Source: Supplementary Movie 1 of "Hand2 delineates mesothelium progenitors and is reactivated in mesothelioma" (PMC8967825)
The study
The authors use zebrafish reporter lines, live light sheet imaging and single-cell sequencing to ask where in the lateral plate mesoderm (LPM), a sheet of mesoderm at the edge of the early embryo, the lining of the body cavities (mesothelium) comes from.

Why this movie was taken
Primordial germ cells travel through the early embryo to the site of the future gonad, and the authors wanted to see them alongside the LPM. One representative living embryo carries two transgenes: drl:EGFP (grey/white), active in LPM-primed mesendoderm and then in the LPM, and kop:mCherry-f'-nos3'UTR (magenta), membrane-targeted mCherry in primordial germ cells. Four-angle light sheet views were fused and the round embryo unwrapped into a flat Mercator map, so sizes are distorted and no scale bar applies. In the paper's stills from this movie, the animal side is up at the early stage and anterior is left at the later stages. The printed clock runs from 6 to 14 hours post-fertilization (gastrulation to early somitogenesis), in 22 frames; the exact interval is not stated.

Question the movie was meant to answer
Where are the germ cells relative to the drl:EGFP cells over this period, and how do both populations move?

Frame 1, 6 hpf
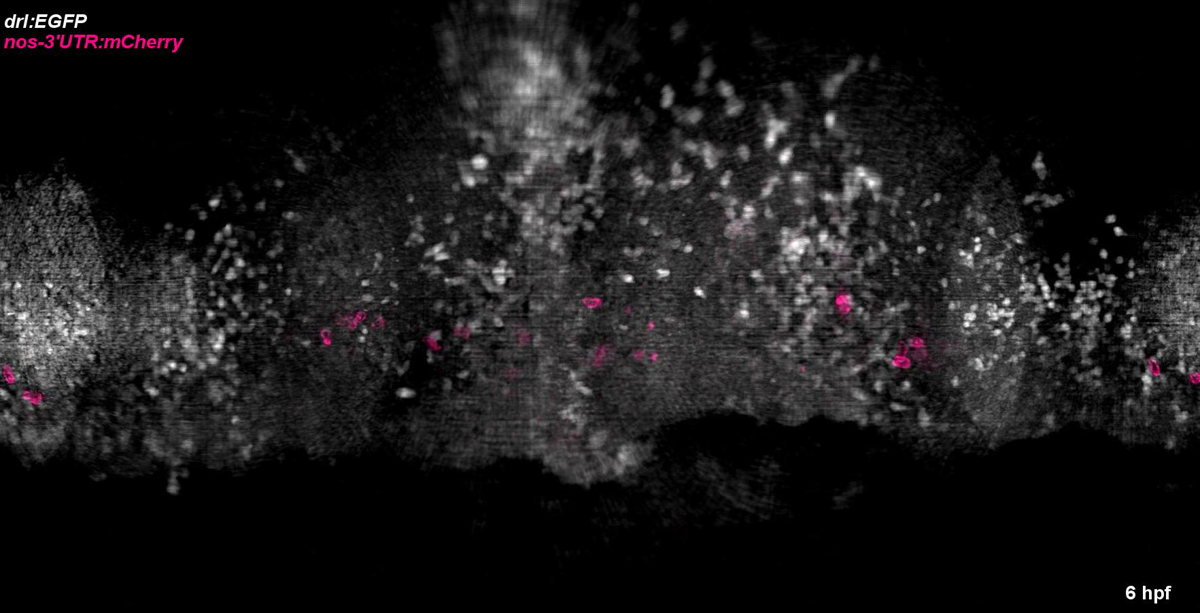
At 6 hpf the zebrafish embryo is in early gastrulation: mesendoderm cells move inward at the margin, the rim of the blastoderm on the yolk, and then spread beneath the outer layer. Those primed toward LPM switch on drl:EGFP, although at this stage the reporter also marks endoderm-fated cells, so a bright cell is not yet a committed LPM cell (PMC6710290). The primordial germ cells have a separate origin. In zebrafish they inherit maternal germ plasm, and the nos3 3'UTR keeps reporter mRNA stable in them while microRNAs help clear it from somatic cells. In other zebrafish work they are already motile by the start of gastrulation (PMC6106808), crawling by blebbing and guided by Cxcl12 from somatic tissue through their receptor Cxcr4b. The movie asks how these migrants and the emerging LPM come to lie relative to each other.

The two populations already share the marginal region but are not organized together. The drl:EGFP cells are mostly separate or loosely clumped, some far toward the animal pole, with no continuous sheet. The germ cells, their membranes outlined by mCherry, are single or in small groups spread around the circumference, mostly nearer the margin than the most animal drl:EGFP cells. This scatter fits germ plasm inheritance that ignores the dorsoventral axis. One frame cannot show their movement.

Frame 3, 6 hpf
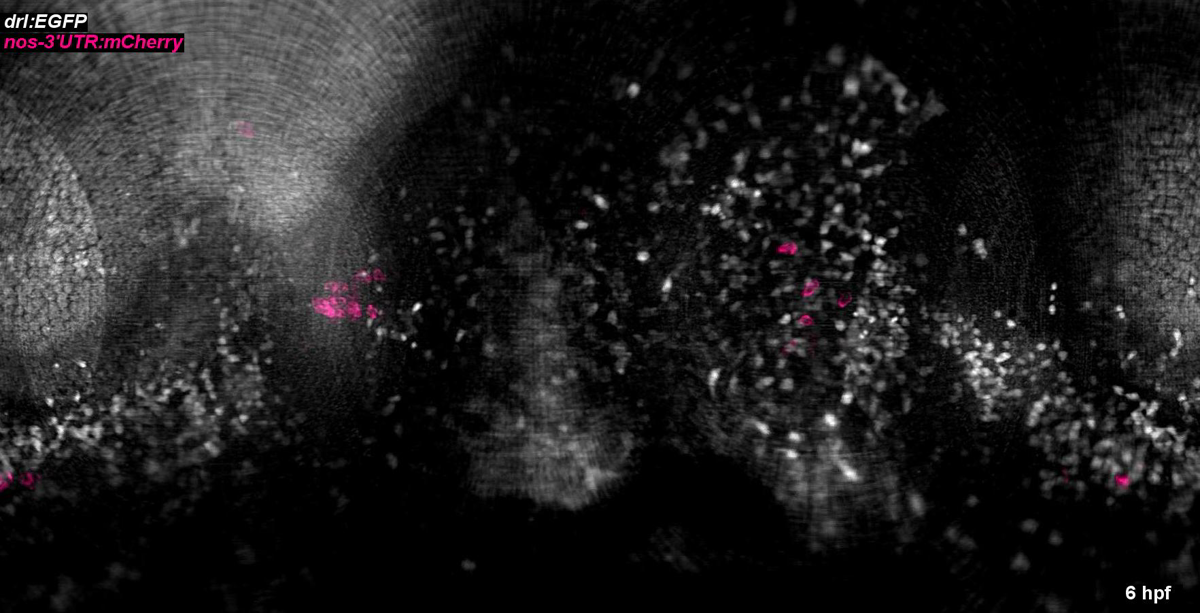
Epiboly is carrying the blastoderm toward the vegetal pole while drl:EGFP cells sort into two arrangements. Near the margin they condense into one band. It looks split between two flanks only because the unwrapped map is cut there; its two halves join across the cut, sagging toward the vegetal pole. The few germ cells at this low point shift vegetally together with the band, so passive transport by the tissue is the simplest reading, and a slight tilt of the embryo in the map probably adds to it. Elsewhere, drl:EGFP cells remain separate and spread over a broad field toward the animal pole. This resembles the random-walk dispersal of early endoderm in other zebrafish studies, though the reporter alone cannot identify them.

The germ cells now lie in fewer, tighter groups. A compact cluster sits at the edge of a region with few distinct drl:EGFP cells, and a looser group lies within the dispersed field; those between them are no longer visible. The cluster's mCherry area grows about fourfold in one frame step, which suggests that cells entered the mapped depth, although gathering by active migration toward Cxcl12-rich tissue may contribute. Association with the drl:EGFP band is therefore still uneven.

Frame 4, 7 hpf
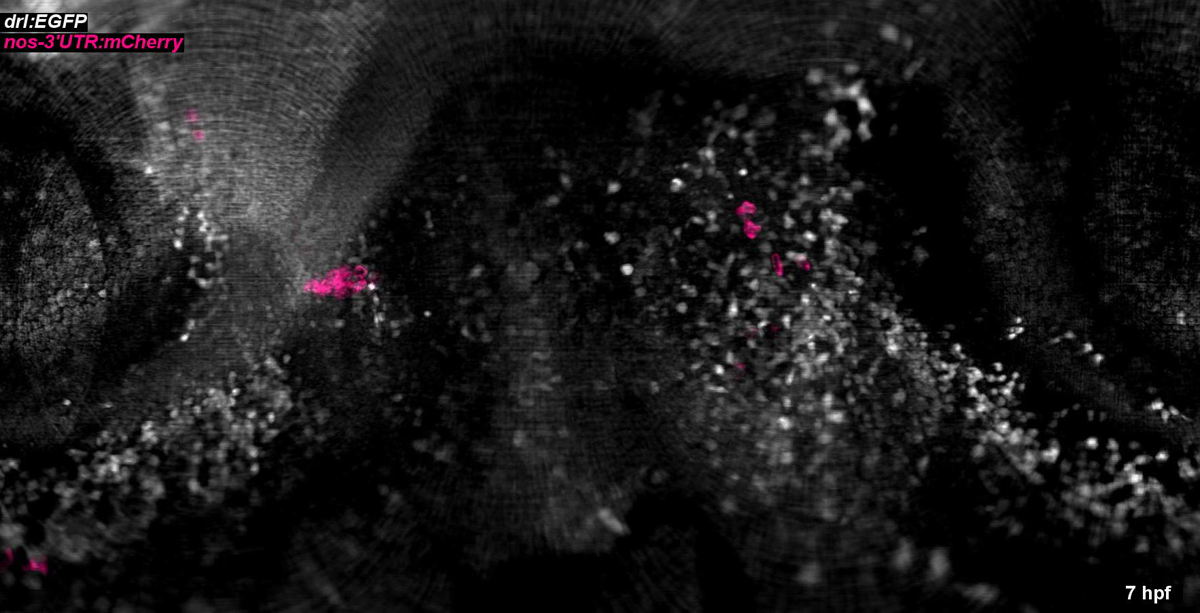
The drl:EGFP population is spreading vegetally and gathering into a clearer arrangement, with germ cell groups behaving differently according to where they sit. The marginal band, still continuous across the cut in the map, sags further toward the vegetal pole, and the germ cells beneath its lowest part descend with it, again fitting transport by epiboly. At one end the band now runs almost continuously into the dispersed field, whose outer side has emptied. This probably reflects early convergence of mesendoderm, although the reporter cannot separate LPM from endoderm here.

The germ cells inside that field instead shift animalward. The whole drl:EGFP pattern tilts in the map, lowering the band and raising the field, and this accounts for part of their shift, roughly half for some cells. The remainder could come from internalized mesendoderm carrying them or from their own crawling. The large cluster has tightened and drawn out at one end while barely moving. Its persistence makes it less likely that a passing depth change created it. It still lies beside sparse drl:EGFP cells, outside the dense band.

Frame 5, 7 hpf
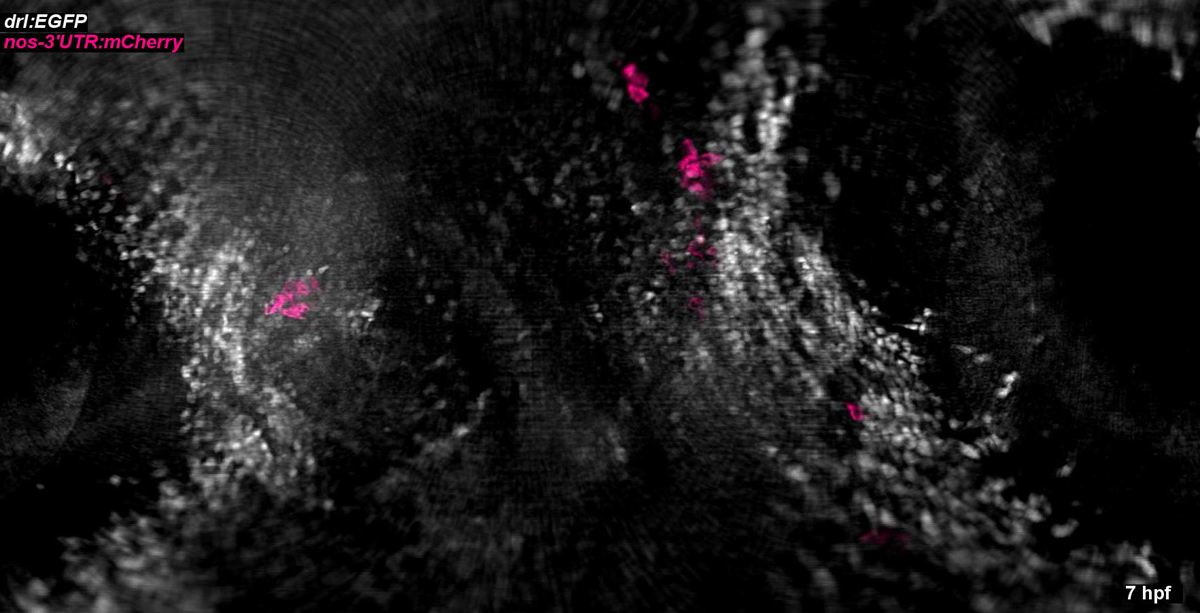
The embryo turns by roughly 30 degrees in the map over this interval, so much of the apparent rearrangement is a change of view. The drl:EGFP mesendoderm now shows two broad limbs facing each other across a sparsely labelled zone. They look like the two arms of the marginal band seen earlier, which frames an unlabelled animal-side region on the far side of the map. Denser packing and alignment of cells along one arm suggest streaming, possibly the start of convergence, and fewer cells remain scattered beside it. The other arm brightens where there were only strings of cells, more than the turn explains, so tissue has probably also entered the mapped depth.

The germ cells now border both arms, mostly on the side facing the sparse zone. The large cluster remains intact but has loosened into a ragged, forked group near its newly visible arm. Others form a row along the opposite arm. The two larger groups toward its animal end are probably the cells seen before within the dispersed field, carried toward the map's edge, where the projection enlarges them. Guidance by Cxcl12 from somatic cells could hold them at this boundary, though tissue transport could also align them. At least one lies within the arm, so the separation is incomplete.

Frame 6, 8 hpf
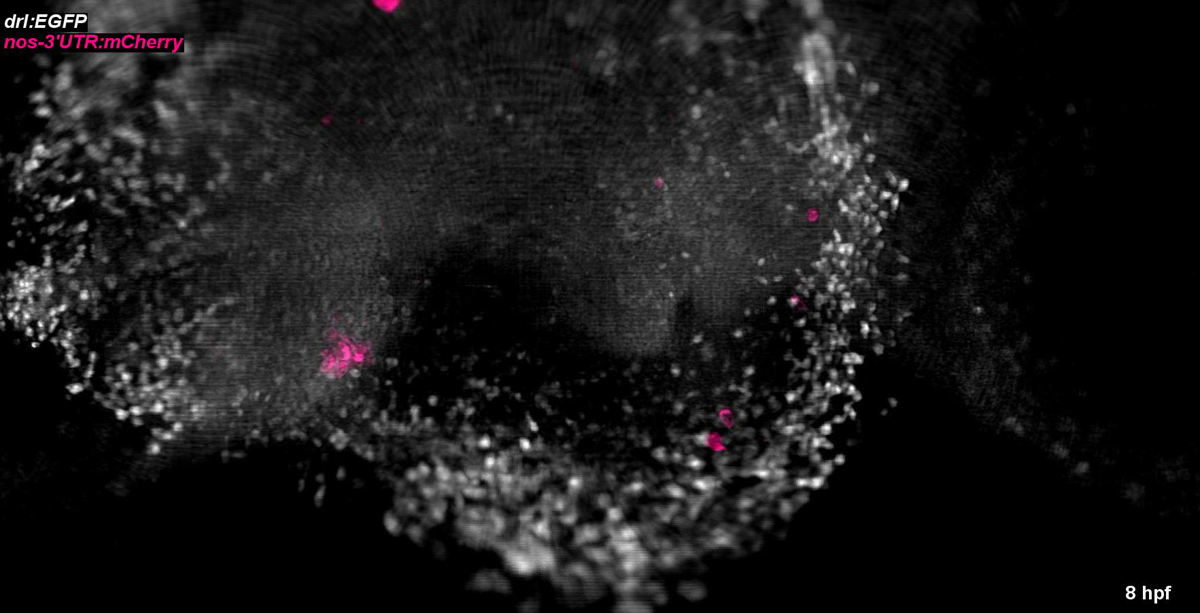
The drl:EGFP cells now line a nearly continuous arc, mainly because the embryo has turned by about 45 degrees in the map, bringing both arms of the marginal band into one view. The arc is thus probably the same band, not a new structure formed in this interval. Its sharp outer limit is the edge that faced the unlabelled animal side before the turn. What lies beyond it is therefore probably ventral and animal tissue without drl:EGFP mesoderm, rather than uncovered yolk; the yolk still being covered by epiboly more likely lies on the arc's inner side. Convergence may be narrowing the steeper limb, but the turn hides how much.

The large germ cell cluster stays together, more compact, on the inner side of the arc; its new map position is mostly explained by the turn. A few single germ cells and a close pair also lie along or inside the opposite limb, close to where the turn would place cells seen before. The two larger groups have been carried past the edge of the map, where only one mCherry patch still shows, so their absence is not evidence of dispersal. Germ cells thus still favour the inner side of the drl:EGFP domain, whether steered by Cxcl12 or carried with the tissue.

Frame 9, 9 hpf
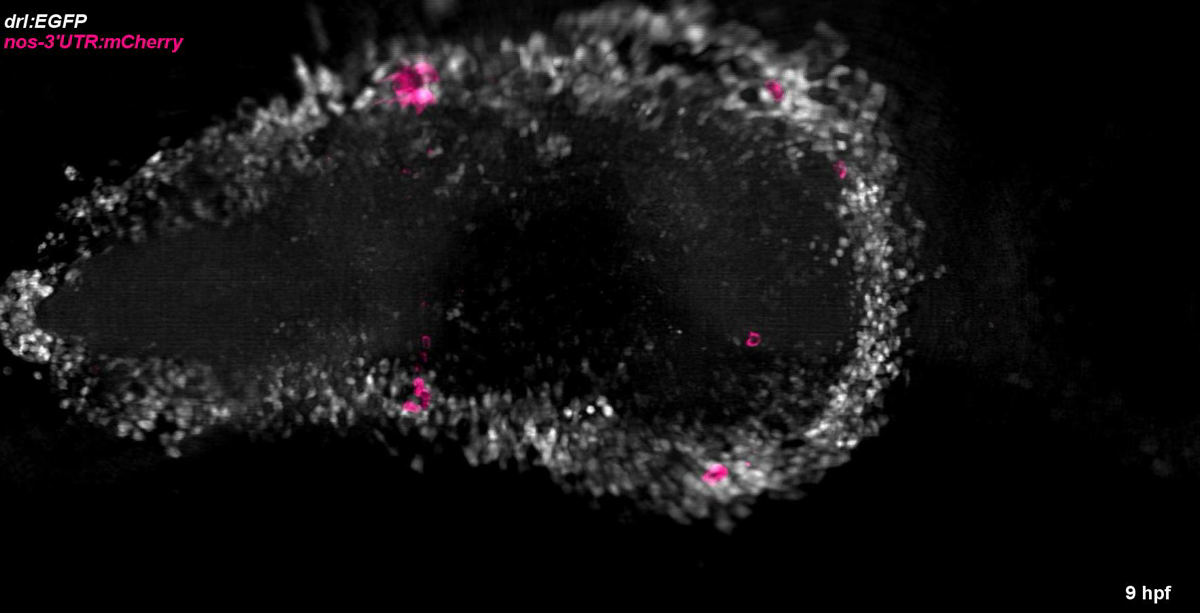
The drl:EGFP population now forms a closed loop around a largely unlabelled interior, probably the future neural, axial and paraxial tissue, together with any yolk still uncovered. The second long limb came into view at the map's edge as the embryo tilted, and the first moved inward and narrowed. This fits dorsal convergence of LPM, though the tilt exaggerates the approach. The outer edge of the long limbs is probably the LPM's lateral, ventral-facing limit.

The germ cells now lie largely on this loop, with groups facing each other across the axis at a similar level, resembling the bilateral clusters described in other zebrafish work. The group on the second limb entered from beyond the map's edge, where projection makes it look larger than it is. The old cluster faded to about a quarter of its signal, then regained roughly half at its limb, so some members probably left the mapped depth and returned. A close pair separated steadily: one cell settled in the band while the other moved into the sparse interior. Shared tissue transport alone does not readily explain that; independent crawling probably contributes.

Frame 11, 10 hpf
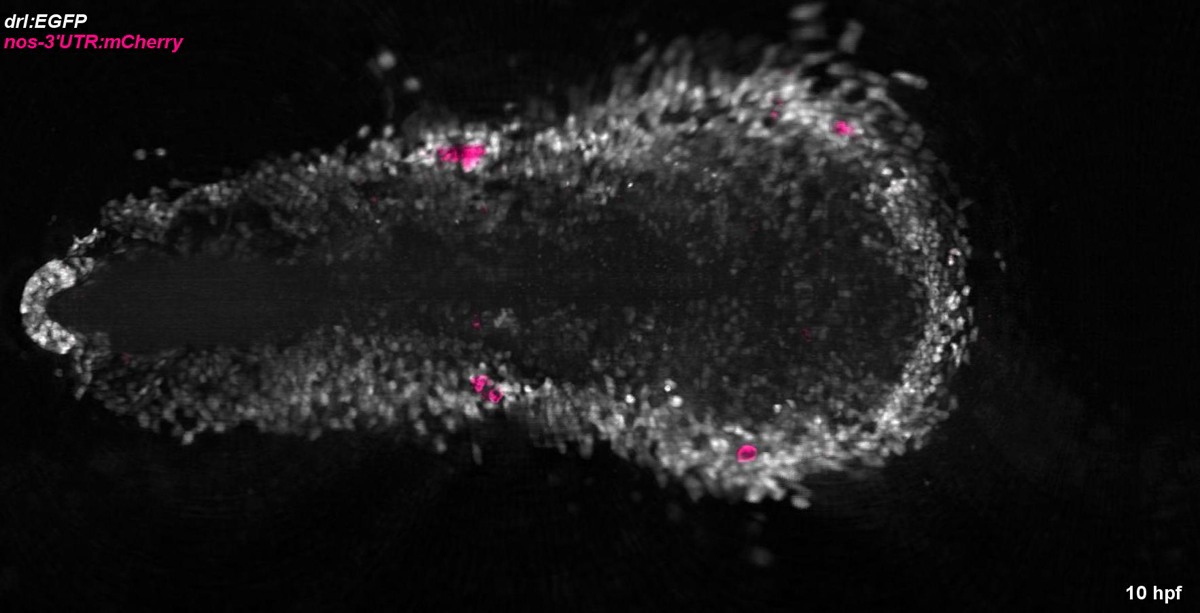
Around the end of gastrulation, convergence and extension are reshaping the LPM loop. Both limbs move toward the midline by similar amounts: measured over the curved embryo, the angle between the two main germ cell clusters falls from about 81 to 65 degrees. One limb seems to travel much further only because the embryo turns in the map at the same time. The loop becomes narrower and straighter but stays broad posteriorly, and its anterior end tightens into a dense crescent. Weaker drl:EGFP cells medial to the limbs are possibly endoderm retaining reporter, although a changed mapped depth may help reveal them.

The two main clusters remain opposite each other and keep their place in or at the inner edge of the LPM. They show similar amounts of mCherry once the map's enlargement toward its edge is allowed for. One flattens along its limb and loses its spiky outline. Each moves closely with the LPM around it, so tissue transport probably accounts for most of their displacement. The medial trail of one cluster mostly disappears, whether by joining it or by leaving the mapped layer.

Posteriorly, one germ cell moves outward and forward while the LPM beside it drifts back, which supports active crawling. The isolated interior cell fades almost completely, so its fate cannot be followed.

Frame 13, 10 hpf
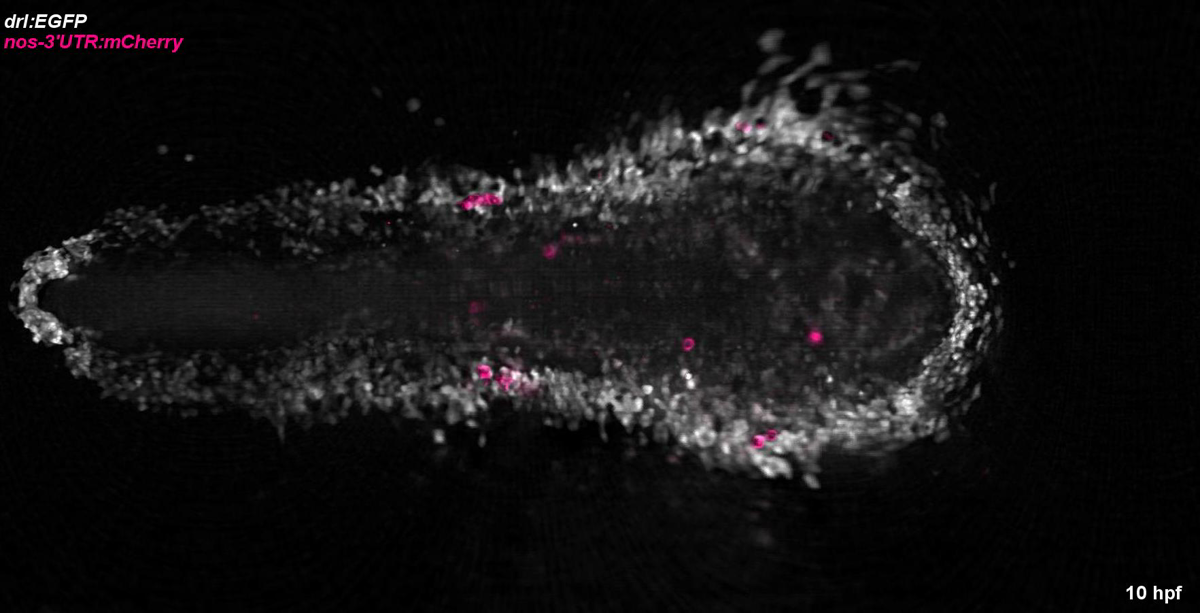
LPM convergence continues on both sides. The angle between the main germ cell clusters falls further, from about 65 to 51 degrees, and the two limbs close on the midline almost equally; the larger shift of one limb in the map reflects a continuing turn of the embryo. Both limbs narrow and the posterior arc shifts slightly backward, consistent with axial extension.

Both clusters move inward with their limbs and stay at nearly the same axial level. One stretches along its limb, which could reflect shear in the narrowing LPM or cells crawling along it. Their matched movement with the surrounding tissue fits transport.

The isolated interior cell that had almost vanished brightens again at the same place, so its fading was an effect of depth and not loss of the cell. Several further mCherry spots appear suddenly in the sparse interior, along with fainter ones beside one cluster. The mCherry background rises diffusely at the same moment, so most of these probably entered the mapped depth and did not migrate out of the LPM. At least one is a crisp ring like a germ cell membrane, so not all germ cells have joined the bilateral groups.

In one posterior limb, a single germ cell becomes a close pair, through division or a neighbour coming into view.

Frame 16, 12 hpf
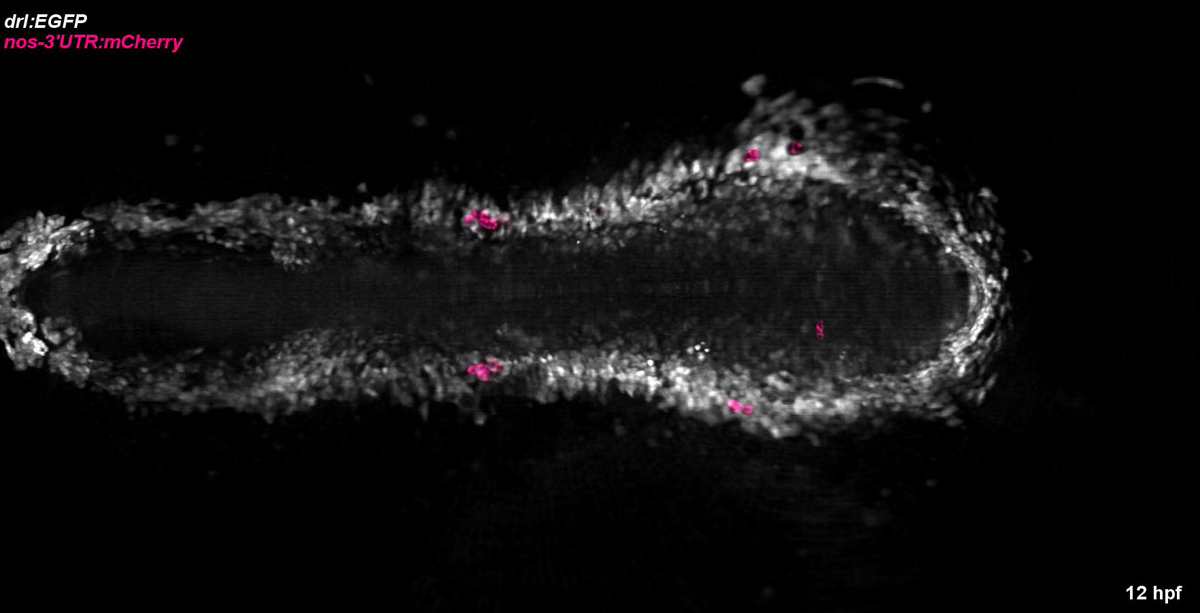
The LPM keeps converging as the embryo enters early somitogenesis. Both limbs shift toward the midline, most clearly in the broad posterior part, and narrow to a waist at the level of the main germ cell clusters. Many cells along their lateral edges lie crosswise to the axis, fitting mediolateral alignment during convergence. The anterior crescent thickens and reaches the map's edge, where distortion may exaggerate its spread.

The two main germ cell clusters travel inward with their limbs and become compact at matching axial levels, so transport probably dominates, with cohesion or shared guidance keeping them together. Posteriorly, a germ cell in one limb advances steadily toward its anterior neighbour, and the opposite pair shifts anteriorly. Nearby LPM shows no obvious matching movement, suggesting active crawling toward the main clusters, as described elsewhere.

Three interior germ cells vanish together early on, more likely by leaving the mapped depth than by joining the LPM. The remaining one becomes a pair, through division or a neighbour appearing.

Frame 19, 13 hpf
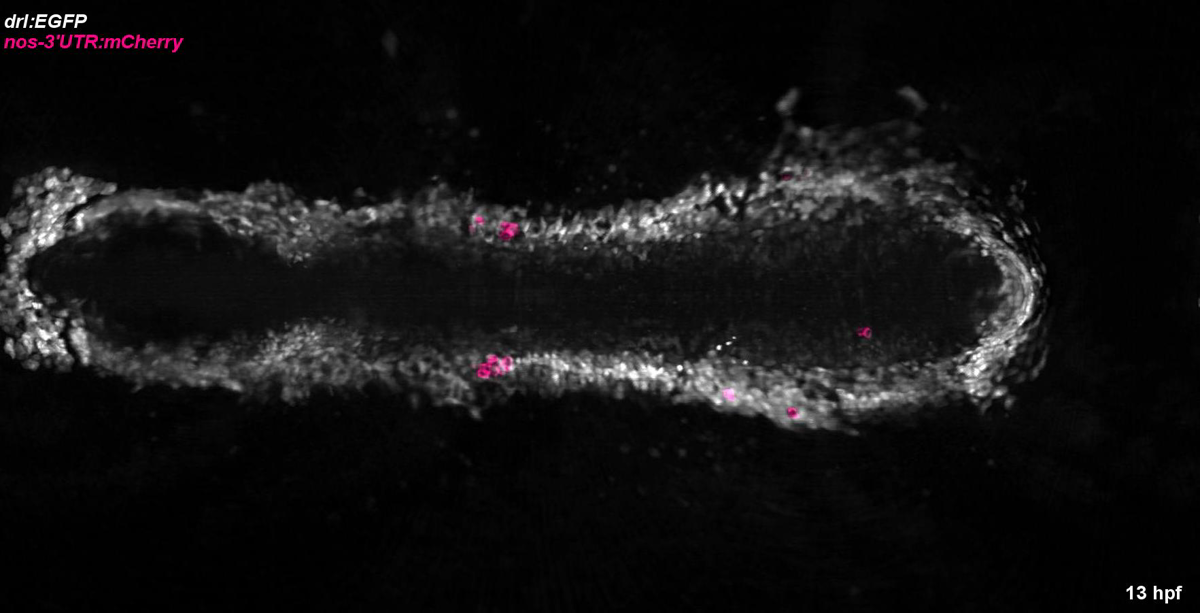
The LPM keeps converging and lengthening, and the extending tail end now carries some of the posterior germ cells backward. The main germ cell clusters come slightly closer together across the midline with their limbs, while the posterior arc recedes from them by roughly 7% and the broad posterior flank on one side moves inward. The interior germ cell pair moves tailward by about as much as the arc, which favours passive transport there.

In that inward-moving flank, the front germ cell shifts medially and posteriorly exactly with the neighbouring LPM. The rear one barely moves back and so gains on it: the gap between them shrinks by more than half, continuing the earlier approach and bringing them nearly into contact. Active crawling by the rear cell is the likely cause. Both then fade, more likely by leaving the mapped depth than by dying. In the opposite limb, the close pair steadily separates: one cell moves tailward at the pace of the tissue while the other edges anteriorly, although nearby tissue drifts back. Independent crawling probably explains this split.

The main clusters remain at nearly matching levels, but one divides into a compact posterior group and a small anterior remnant, so cohesion is loose.

